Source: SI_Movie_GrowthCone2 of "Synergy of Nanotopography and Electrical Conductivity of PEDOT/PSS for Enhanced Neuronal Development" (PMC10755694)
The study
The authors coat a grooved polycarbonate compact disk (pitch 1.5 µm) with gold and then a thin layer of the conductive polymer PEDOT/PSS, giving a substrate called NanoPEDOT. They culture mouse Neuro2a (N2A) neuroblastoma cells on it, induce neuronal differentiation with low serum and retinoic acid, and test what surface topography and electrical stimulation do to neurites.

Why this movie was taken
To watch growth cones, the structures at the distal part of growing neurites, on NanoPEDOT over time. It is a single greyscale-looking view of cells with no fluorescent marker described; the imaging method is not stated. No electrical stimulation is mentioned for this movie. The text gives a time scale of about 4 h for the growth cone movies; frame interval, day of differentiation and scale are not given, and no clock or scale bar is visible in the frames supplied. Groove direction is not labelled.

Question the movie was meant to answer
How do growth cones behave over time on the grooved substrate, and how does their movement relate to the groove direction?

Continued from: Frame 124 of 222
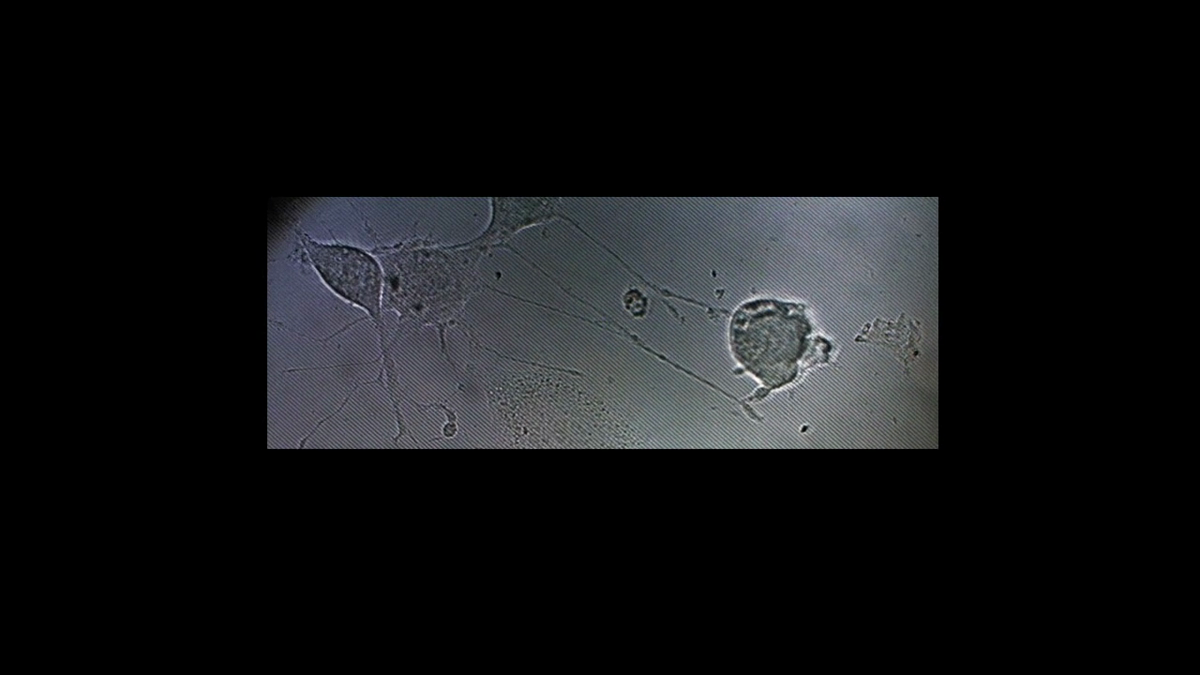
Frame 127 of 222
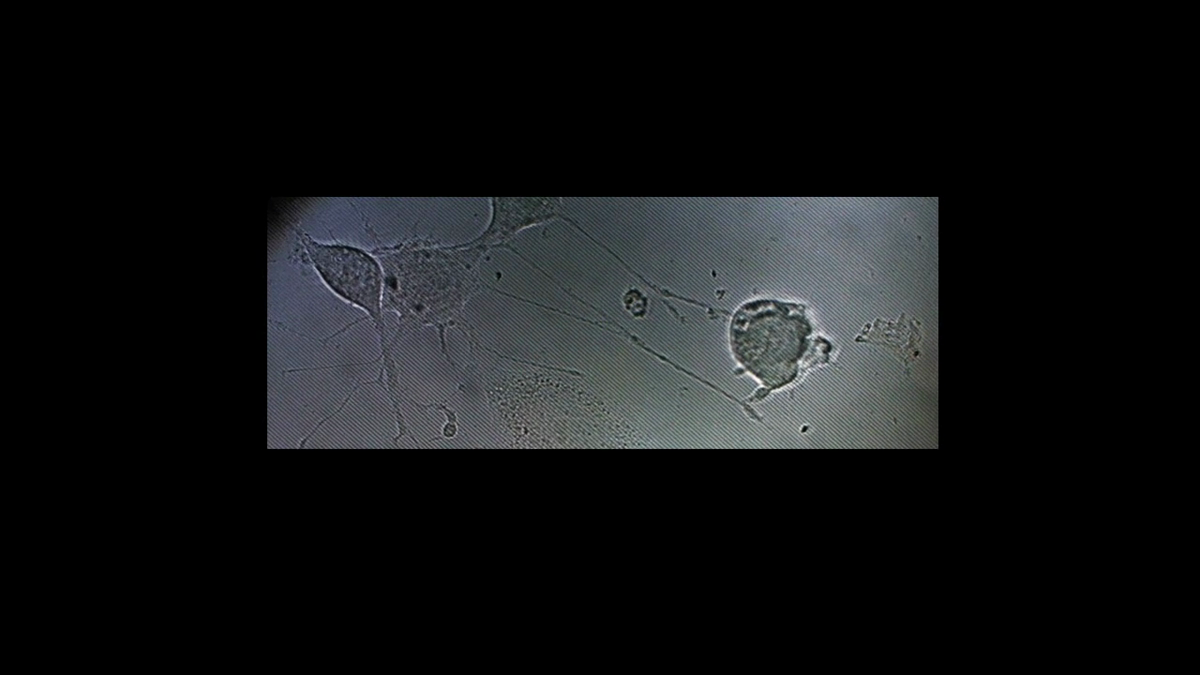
The cells and neurites are in a quiet phase, with no growth, retraction or remodelling that I can separate from flicker. The thick rounded cell keeps the same pale compartments along its upper rim, the same curled far-side remnant and the same attachment at its lower foot.

If the movie spans 4 h, this interval is about three minutes. In other cells, active blebs typically swell and retract within a minute or two, so the unchanged margin argues against vigorous blebbing now. The pale compartments are more likely persistent vacuoles or membrane folds. The slight extra curve I considered at the foot's outer process does not develop further, so it was probably focus variation.

The free-ending neurite's tip stays paused and the long shafts keep their paths, consistent with adhesion balancing tension. Groove-guided advance remains untested.

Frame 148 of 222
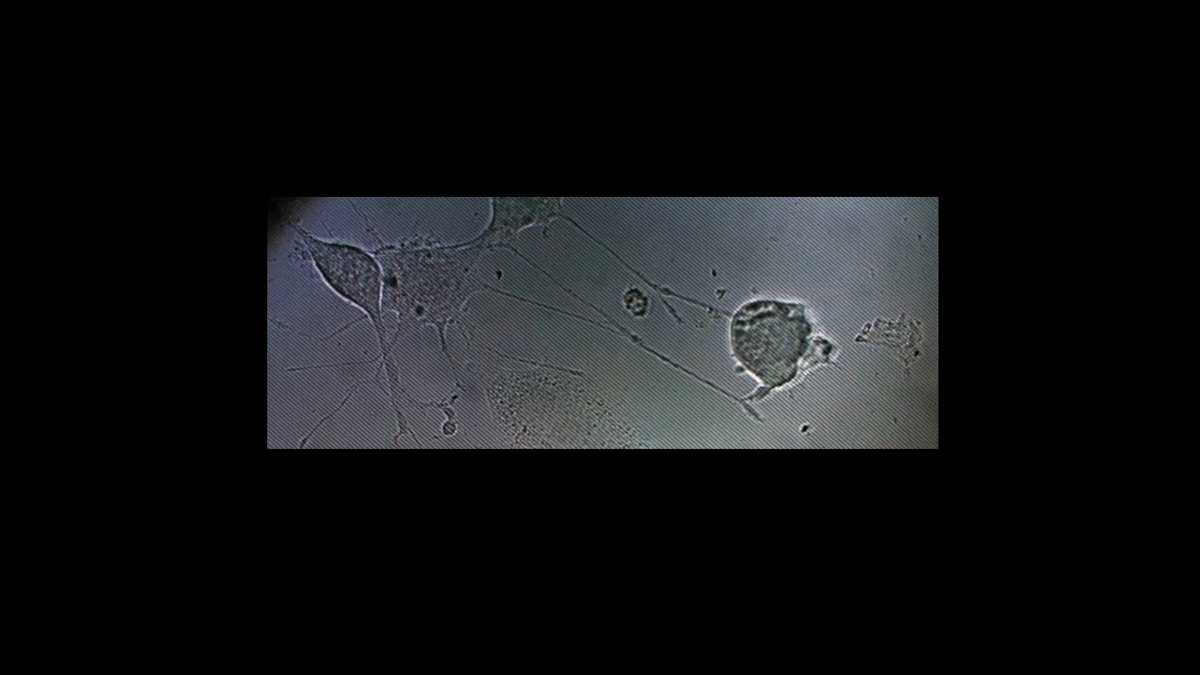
The growth cone at the side branch pulls itself together: the beaded stub left beyond its tip is drawn back into line with the shaft, so the branch ends straight and without a visible filopodium. The branch itself does not shorten clearly, so this is withdrawal of a probe rather than of the neurite.

The thick rounded cell resumes modest remodelling. Along its upper rim, the separate pale compartments at the neurite-facing shoulder gradually give way to a more continuous, scalloped band, which could be vacuoles merging or the surface folding. Its curled far-side remnant becomes darker and more compact, with fine spikes at its edge. These are probably retraction fibres left as the cortex pulls membrane in, although filopodia would look similar. The lower foot keeps its attachment.

Below the cluster, a gap opens between the thick neurite and the junction of one of its thin side branches, leaving the junction held by fine strands, as tension on the branch would do. The bulb-ended process looks more beaded by the end, but focus also changes and its tip does not advance. A dark particle that appears late beside it is probably debris.

The free-ending neurite's slim tip stays put, so groove-guided advance is still untested.

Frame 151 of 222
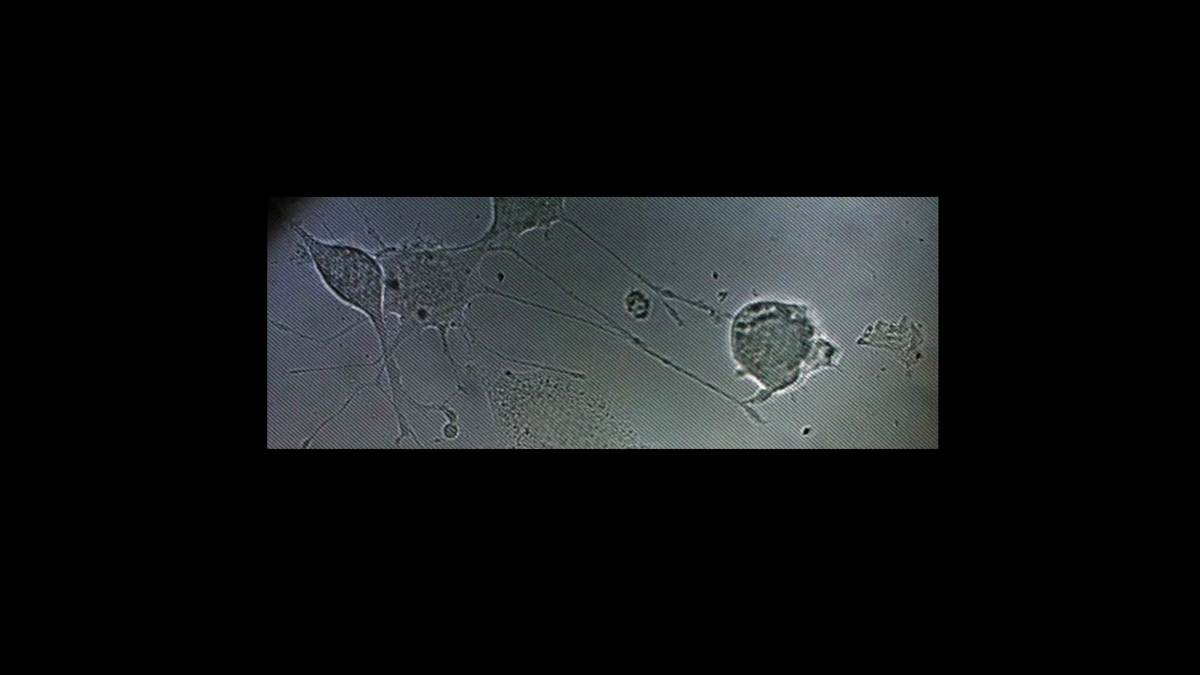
The cells and neurites stay quiet over these three frames; the apparent changes come with a small shift of the whole field and a refocus at the last frame. The thick cell's far-side remnant keeps its outline, its attachment and the fine process at its corner while its dark core turns paler. That paling coincides with flat neurites elsewhere becoming crisper, so focus explains it better than renewed spreading. It also means that part of the darkening I read earlier as compaction may have been optical. The fine process stays the same length, favouring a passive retraction fibre over a probing filopodium.

Beside the bulb-ended process, the dark particle disappears in the last frame while the knob and the swelling above it remain. This supports loose debris rather than cargo, though the swelling itself is still unexplained.

Allowing for the field shift, the free-ending neurite's tip is still paused and the long shafts remain anchored, so groove-guided advance is untested.

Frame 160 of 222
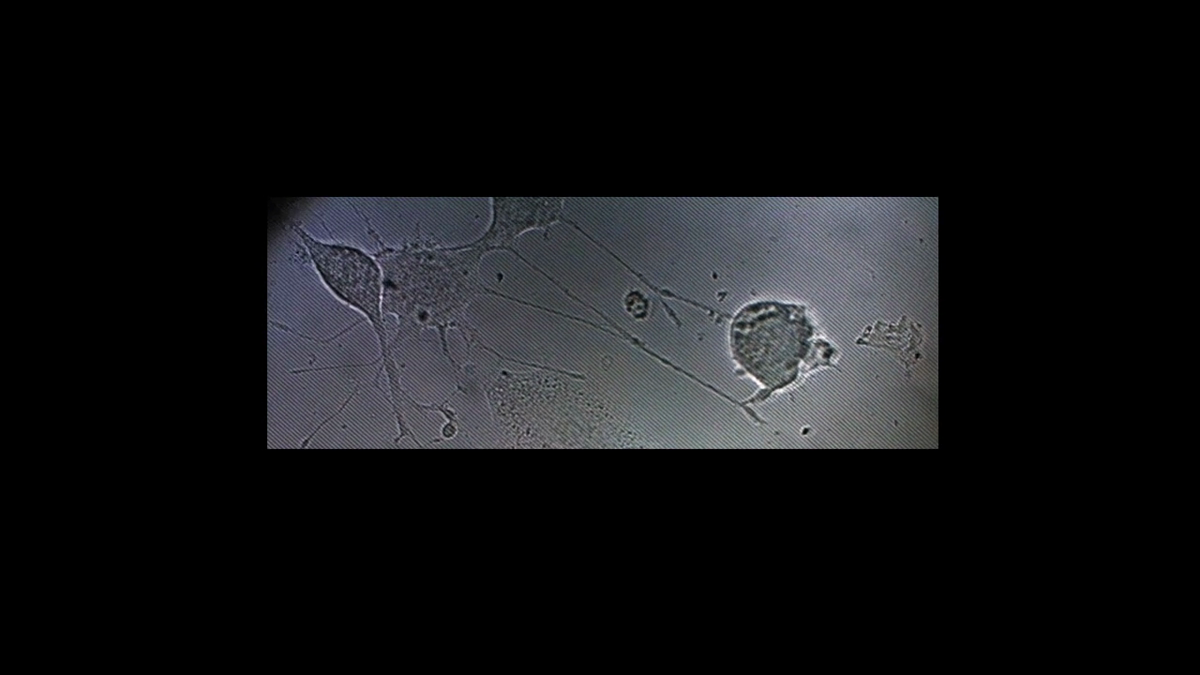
The thick rounded cell has almost stopped remodelling, and its contacts hold. The far-side remnant keeps its dark core and may round up slightly, but it changes little more than fixed residue nearby does, so any further compaction is small. A contractile cortex that has already folded most of the poorly attached membrane would behave this way.

The fine process at the remnant's lower corner becomes clearer, perhaps slightly longer, early on and then holds. A retraction fibre exposed as membrane recedes would do this; a filopodium that extended and then stalled is less likely but possible.

The side branch of the upper long neurite ends in a straight, blunt tip throughout, with no filopodium reaching out, so its growth cone seems to be resting after its earlier probe. The bulb-ended process keeps its knob and upper swelling. The free-ending neurite's slim tip also stays put, still pointing well off the grooves. A faint ring and a speck drift in between the neurites without disturbing them and are probably debris. Groove-guided advance remains untested.

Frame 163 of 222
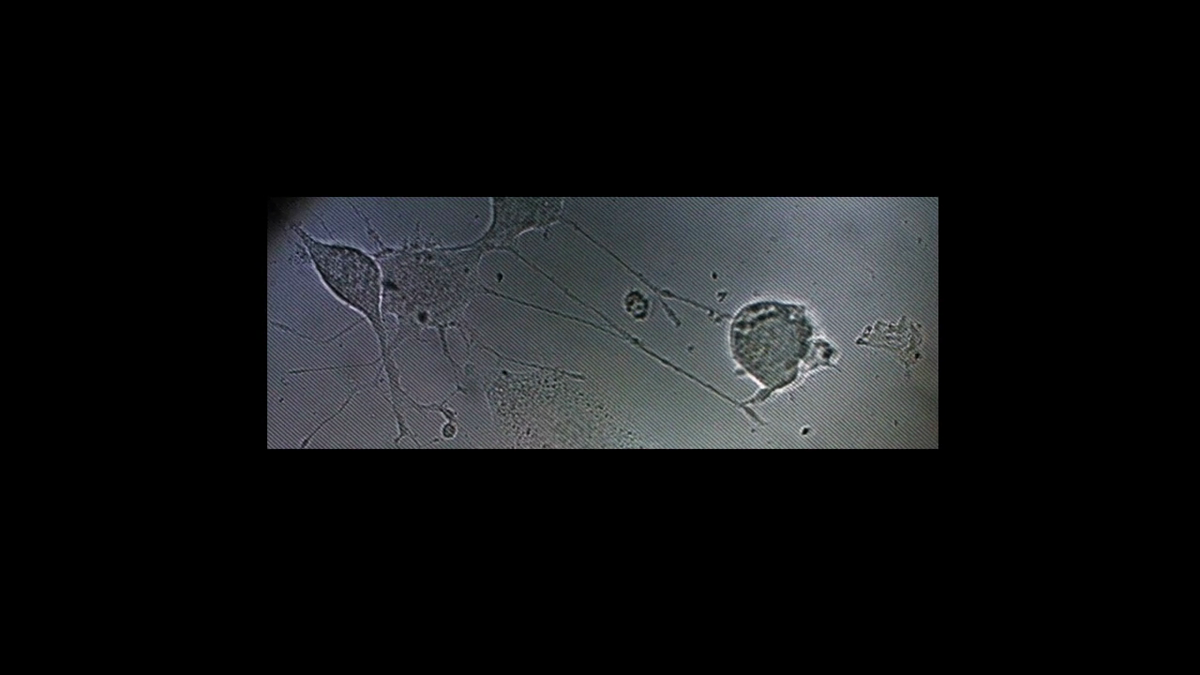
The neurites and cells hold their contacts over this short interval. The thick cell keeps the same pale compartments along its upper rim, the same dark-cored, spiky far-side remnant and the same lower foot, whose slim tip lies along the grooves. Any remaining remodelling is too slow to show in about three minutes, if the movie spans 4 h. The free-ending neurite, the side branch and the bulb-ended process also keep their tips in place.

What moves is loose material. A small speck beside the thick cell's neurite-facing edge keeps drifting, and a faint ring crosses from the long shafts to the free-ending neurite, where it overlies the shaft. Both were already on the move, so gentle flow of the medium explains them, and the neurites they pass do not bend.

On the cluster's far side, one thin process that crosses the grooves may look slightly longer at the end, but its reach depends on contrast near the edge of the illuminated field, so I do not count this as extension. Groove-guided advance remains untested.

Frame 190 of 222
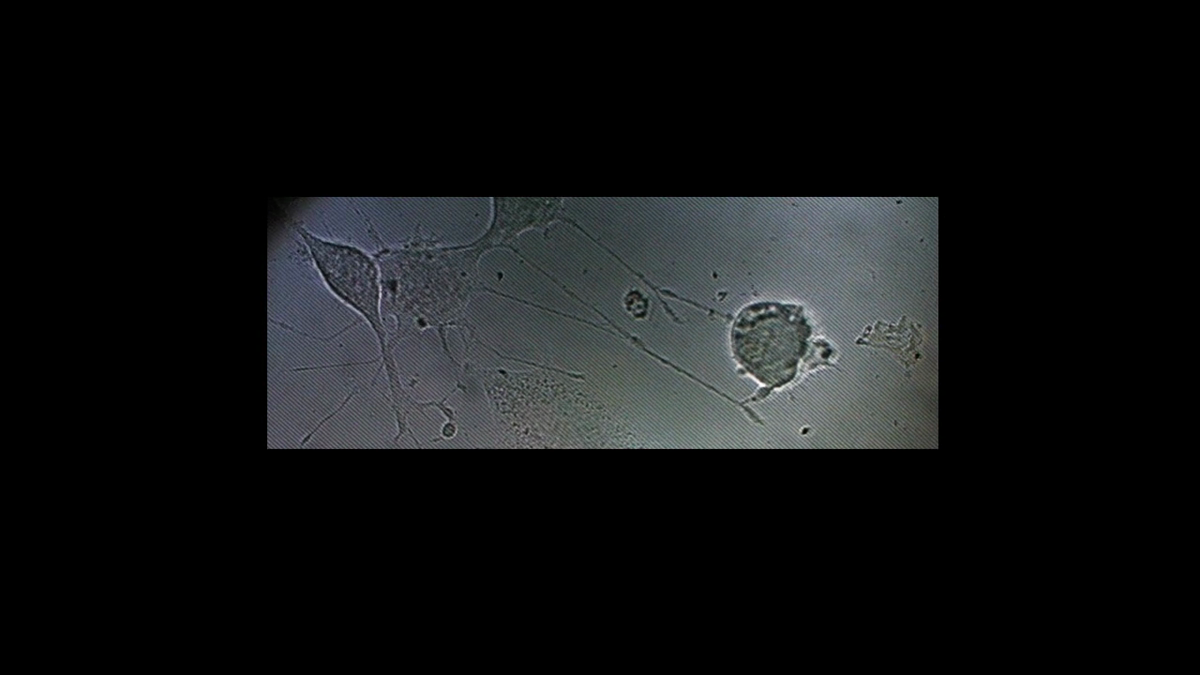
The growth cone of the upper long neurite's side branch probes again. Its straight, blunt tip forks about halfway through, then holds out a short filopodium to one side, across the grooves, which is fading by the end. The branch itself does not lengthen, so this is another scan that does not turn into advance, much like the unaligned filopodia seen on nanoscale lines elsewhere (PMC3012734). The parent shaft keeps its path.

On the thick neurite below the cluster, the thin strand that still tied the outer part of a side branch to its junction disappears early in the interval, while neighbouring strands remain visible. The junction is left with a pointed end, so the branch has probably parted under tension, though a strand thinned below visibility would look the same.

The thick cell keeps its rim compartments and dark-cored far-side remnant, so the earlier gathering has largely stalled, probably because adhesions now balance cortical tension. The foot's slim tip stays along the grooves. On the cluster's far side, the thin groove-crossing process keeps its reach and then looks slightly shorter as contrast fades.

The free-ending neurite's tip stays put, so groove-guided advance is still untested.

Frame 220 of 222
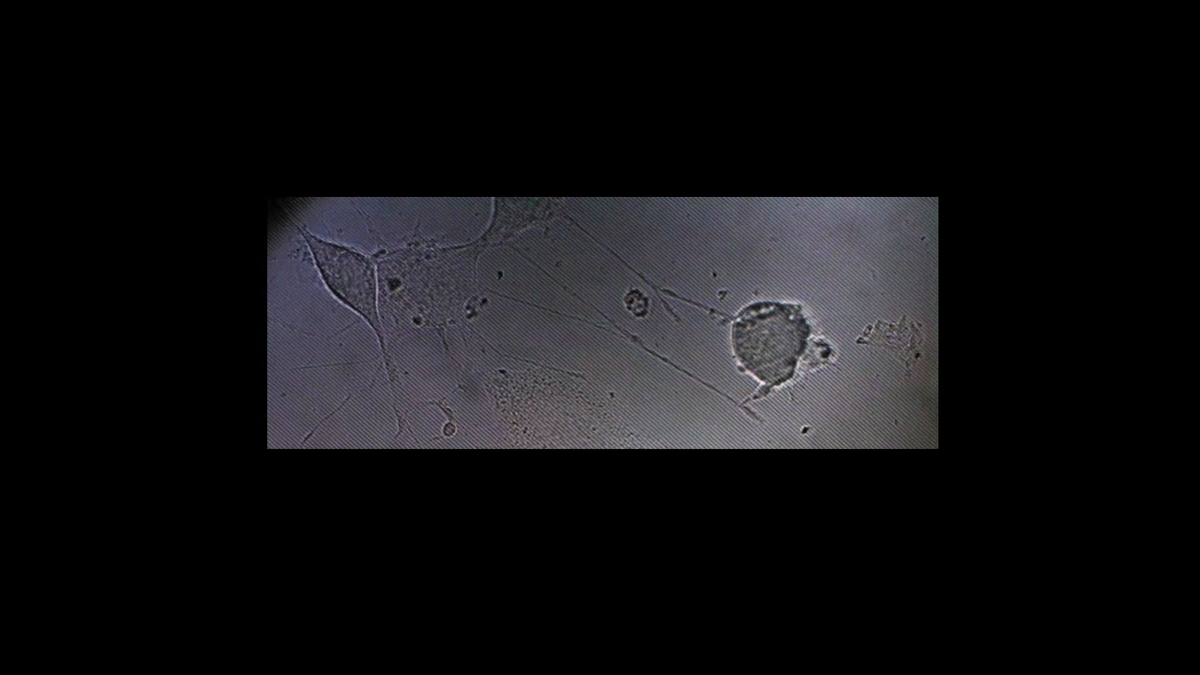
The neurites stay anchored to almost the end of the movie, while the one large movement belongs to loose material. A clump of fragments comes in beyond the thick cell, drifts toward the cluster, slows and ends at the middle cell's margin. It crosses the grooves and passes close to the free-ending neurite without displacing it, so slow medium flow probably carries it; a crawling cell is unlikely. Whether it slows by touching the cell or as the flow weakens is unclear.

The side branch of the upper long neurite loses its lateral filopodium, shows a short one again briefly, and looks straight at the end, so its probing has not become growth. The foot's slim tip stays along the grooves, and the lower long shaft stays straight, about 12° from them.

The thick cell keeps its compartments and dark-cored remnant. The fine process between its remnant and foot becomes clearer, perhaps slightly longer, with a small fork, but stays short. In the cluster, the spindle-shaped cell draws out further: it now tapers smoothly at both ends and its border with the middle cell has straightened, as tension along its axis would produce.

The free-ending neurite's tip has not moved in this interval. The movie thus shows durable adhesion with repeated probing, but cannot show whether grooves guide advance.

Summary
Differentiating Neuro2a neurites balance shaft tension against substrate adhesion, and their growth cones advance when adhesions convert actin flow into forward movement. Here the balance favoured anchorage with repeated probing. Times assume 222 frames span about 4 h; each picture is held for three frames, so moments are about three minutes apart. No neurite grew far. The free-ending neurite's rounded knob slimmed into a taper by frame 85 (about 1 h 30 min), and its end moved about one to two groove spacings in all, mostly by frame 100. The side branch of the upper long neurite extended and withdrew filopodia several times, the longest around frame 109 (about 2 h). Apparent losses of most thin neurites reversed with focus.

The thick cell changed most. Its knobbly margin smoothed by about frame 34, its refractile bodies became longer compartments by frame 64, its neurite-facing spike withdrew into a bud by about frame 118, and its far-side flap crumpled and gained a dark core by about frame 148 (about 2 h 40 min). Cortical contraction between retained adhesions probably drove this. Fine processes swept around its lower foot between about frames 40 and 100. The lower long shaft swung and straightened as the foot moved. A late fragment clump drifted to the cluster.

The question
The movie answers the question only partly. Growth-cone-like tips here probe for hours with almost no net advance. The side branch reached across the grooves around frames 88–115 and again around 172–190, withdrawing each time. The tip at the thick cell's foot swept sideways, then from about frame 106 settled within about 2–3° of the lines and stayed. In other work on nanoscale lines, unaligned filopodia scan and retract while aligned ones are stabilised (PMC3012734), and these two tips fit that.

The lower long shaft turned from about 18° to 12° off the lines, mostly by frame 64. That is in the direction guidance would predict, but its anchorage was moving and tension straightens shafts. The free-ending neurite stayed 25–30° off the lines, and thin processes on the cluster's other side cross them. With no clear advance and no flat control, the movie cannot show that grooves guide movement.

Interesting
1. The middle cell's lower lobe in frame 1 has drawn back by frame 34, leaving thin spikes that become one tapering process by frame 85; from then a fine thread links it to a small dark body near the bulb-ended process. This could be a retraction fibre or a nascent neurite. I am fairly confident of the withdrawal, less of the identity. Actin and microtubule reporters would help: microtubule entry would favour a neurite.

2. The thick cell loses its knobbly margin, reels in a spike and gathers its flap while neurites stay attached. This could be actomyosin-driven rounding, stress or preparation for division. The shape change is clear, its cause unknown. Myosin inhibition, viability dyes and a chromatin marker could separate these.

3. The spindle-shaped cluster cell draws out: its narrow neck onto the thick neurite becomes a smooth taper by frames 148–160, and its upper pole is sharper by 151 and 220. Below it, one thin side branch appears to part from its junction around frame 172. Both suggest rising tension along this neurite; confidence is moderate for the taper and lower for the parting. Cutting the neurite with a laser and comparing flat and rotated-groove substrates would test tension against topography.

